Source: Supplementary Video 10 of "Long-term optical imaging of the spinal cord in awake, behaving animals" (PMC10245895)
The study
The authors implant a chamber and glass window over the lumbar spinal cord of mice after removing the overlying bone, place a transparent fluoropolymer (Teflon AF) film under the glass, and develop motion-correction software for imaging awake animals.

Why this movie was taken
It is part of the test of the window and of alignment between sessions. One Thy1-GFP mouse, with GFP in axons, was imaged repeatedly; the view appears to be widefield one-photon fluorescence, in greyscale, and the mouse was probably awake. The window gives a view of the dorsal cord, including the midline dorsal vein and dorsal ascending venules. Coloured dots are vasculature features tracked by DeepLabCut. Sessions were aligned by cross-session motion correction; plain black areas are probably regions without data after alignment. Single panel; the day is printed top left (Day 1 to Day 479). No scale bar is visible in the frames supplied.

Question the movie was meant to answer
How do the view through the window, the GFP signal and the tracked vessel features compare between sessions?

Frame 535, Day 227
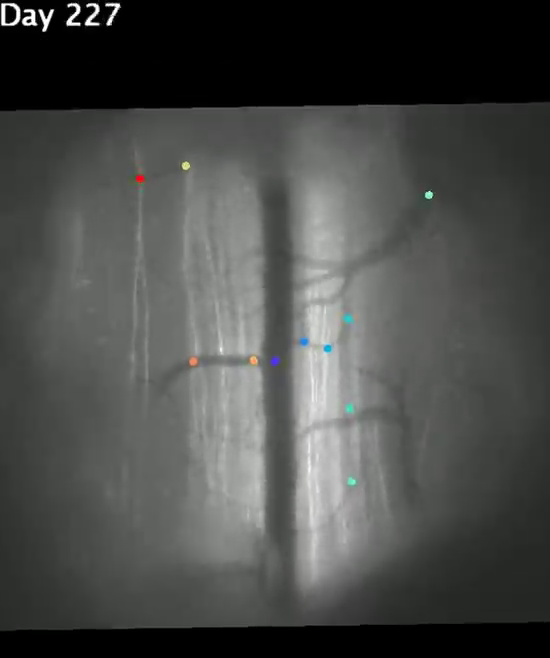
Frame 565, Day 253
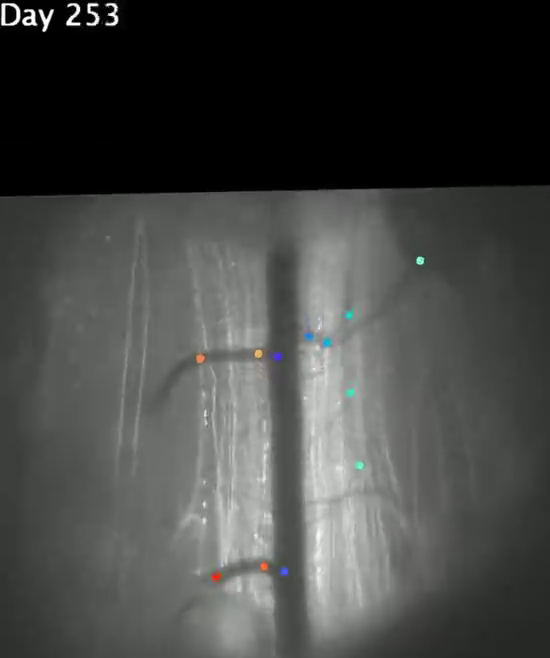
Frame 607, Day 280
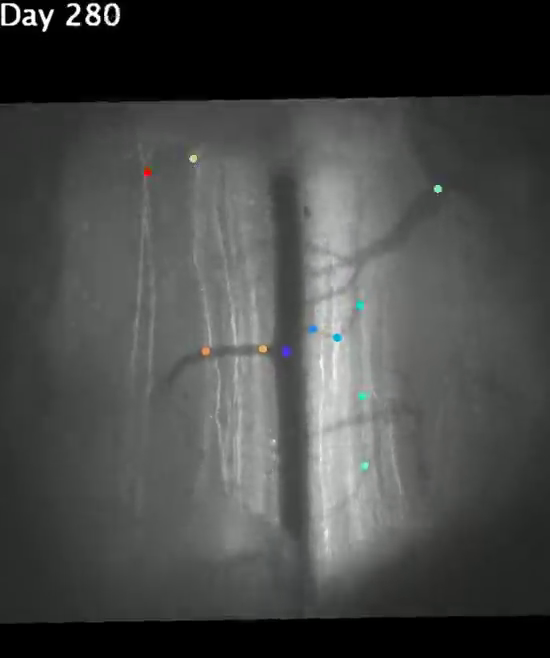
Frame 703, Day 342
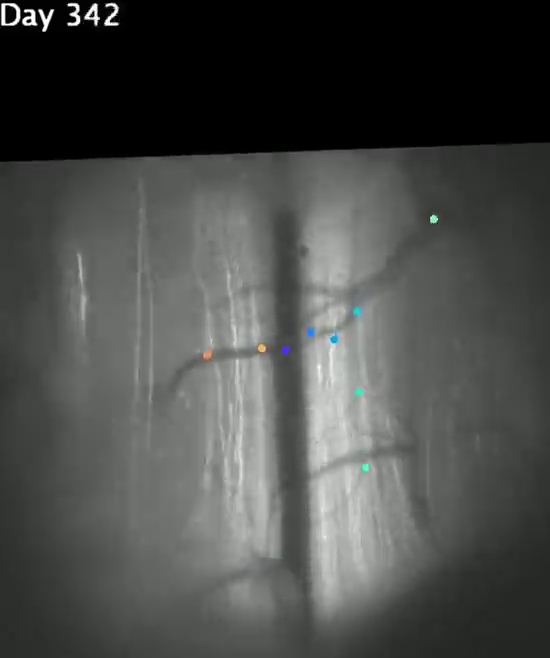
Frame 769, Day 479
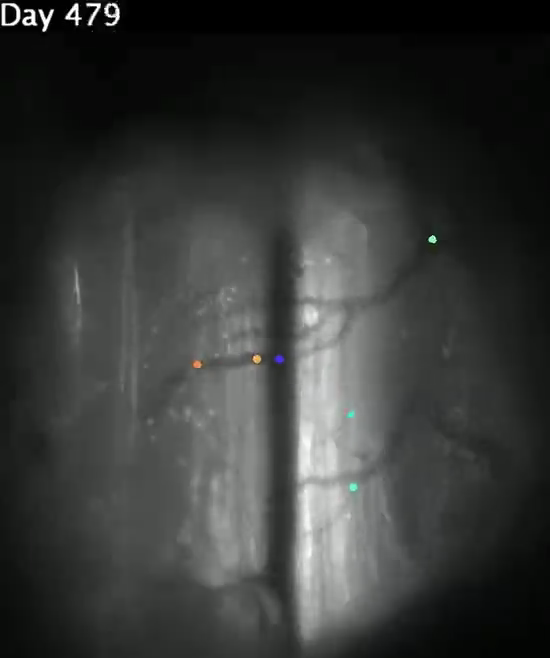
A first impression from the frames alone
An intense GFP line starts abruptly, thickens, then is lost from one end over weeks. Seen: by Day 365 a very bright line begins abruptly just beyond the curved venule's junction and runs along the vein. By Day 406 its near part has gone and the rest is broken pieces. Only traces remained by Day 445. Inference: this resembles an axon or small bundle that swelled and was then fragmented or cleared from the curved-venule end first. The direction is informative, because a wave from the injury site, clearance by local phagocytes and random fragmentation predict different patterns.

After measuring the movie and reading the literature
A bright spinal nerve fibre fails in steps
In one mouse imaged for over a year, one nerve fibre beside the spinal midline lit up from a blunt head-side end, thickened for about six weeks, then lost its head-side 0.4 mm (approximate scale) between two sessions five days apart, and the rest broke up and faded.

Some tests could not be run: this is one line in one mouse, with no sight of its cell body, its rostral continuation, immune cells, or anything between Days 389 and 394. The cause and mechanism are therefore untested.

The line itself is real. It lies beside the dorsal vein on the animal's right, parallel to the dorsal column fibres, with a blunt end roughly 50 um caudal to the curved venule's junction. The paper's compass puts rostral at the top, so the end lost first is rostral.

After registering sessions on vessels, I measured contrast along the line. On Day 342 only a short rostral piece stood out; by Day 349 it reached the crossing venule and by Day 357 nearly the caudal window edge. A few beads lit ahead of the main front, and one near this path had been present since Day 280, so onset was not strictly at one end. Over the next 11 sessions the tip stayed within y 11-17 in nine and at y 5 in two, while the line widened. Saturation prevents any claim about the amount of GFP.

Between Day 389 and Day 394 the rostral 110 pixels, about 0.4 mm on an inferred scale, disappeared, earlier than first described. Neighbouring fibres and fine vessels in the same place remained, which argues against cover or defocus. Background brightness rose in the same interval, so I do not rely on an apparent brightening of the caudal part. The remainder broke into beads. Over five sessions to Day 434 the most caudal band fell to about a fifth, while the rostral-most bead dipped and returned to its starting value. Broad signal came back in part of the lost band on Days 457-479; it is not a line, but counts against a clean loss.

The best reading is a failing axon that fills with GFP behind a rostral block, swells, and later degenerates. An ascending sensory fibre with its cell body on the caudal side would fit, at about even odds. Direction alone cannot decide, since Wallerian breakdown can run either way. The first reader's swelling and fragmentation hold; loss from one end holds only for the Day 389-394 step.

The authors use this recording to show lasting clarity. Fig. 3c skips from Day 102 to Day 445; Extended Data Fig. 7 contains tiny thumbnails without comment.

Swelling then fragmentation in dorsal column axons is known within hours of injury. What remains new is a single case with a weeks-long swollen stage and no deliberate nerve injury, under a window more than a year old. Two likely precedents could not be opened. I score it a new case of a known kind.

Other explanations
Probabilities are exclusive and sum to 1 with the best explanation (0.50). (1) Disconnected distal segment breaking down: for, eventual loss of the visible length and beading; against, six weeks of gain and persistence, longer than ordinary Wallerian fragmentation. 0.20. (2) Dying-back of an uncut axon (age, long-term window, vessel change): for, mouse over a year under the window and other late bright profiles; against, no direct evidence, cause not visible. 0.15. (3) Tissue cover or defocus hid the rostral part: for, broad signal in part of that band on Days 457-479; against, neighbour texture and brightness kept across the loss and no line returned. 0.04. (4) Display or alignment artefact: for, clipping and background drift; against, neighbours do not vanish with it. 0.02. (5) Autofluorescent or phagocytosed debris: plausible for late beads, poor for a long thin line that fills. 0.05. (6) Other. 0.04. A wave from an injury site, phagocyte clearance and segmental breakage cannot be separated here.

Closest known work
Nearest opened: PMC4519925 (passages), YFP-H dorsal funiculus after contusion: axons that look intact swell at 1-2 h, fragment at 3-6 h and lose continuity by 9 h. Same order of swelling then fragmentation; differs in a known injury and hours, not weeks. What is left as new is one case with a weeks-long swollen stage and nearly fixed end, without a deliberate nerve injury. PMC6588497 (passages): review of pinprick and laser dorsal column injury, bidirectional fragmentation and retraction, Wallerian loss; same fibre class, deliberate injury. PMC549193 (passages): Wallerian degeneration runs in either direction depending on lesion, and slow WldS axons show end bulbs, swellings and gradual decay; peripheral nerve, but shows direction alone does not identify cause. PMC4437044 and PMC3050905 (abstract openings only): dieback in vivo after cord injury; YFP expression modifies dying-back. PMC3429123 (Farrar 2012) and PMC4441580 (Lorenzana 2015) could not be opened and may contain closer cases.

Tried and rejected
Absolute GFP intensity: rejected, clipped at 253. Slope of smooth dieback: rejected, the tip stays for 40 days and then jumps. Occlusion at Day 394: tested against neighbours and disfavoured. Continuing one-end sweep after Day 394: not supported, caudal end fades most. Caudal brightening at Day 394: dropped, background rose in the same interval. Tracing the fibre before Day 342: unresolved, only a bead and faint streaks, and a neighbouring axon enters the search window. Day 445 profile: excluded for poor registration. Late Day 457-479 signal: ambiguous, not counted as remnant, but listed as adverse. Comparison with severed labelled root axons: no suitable movie.

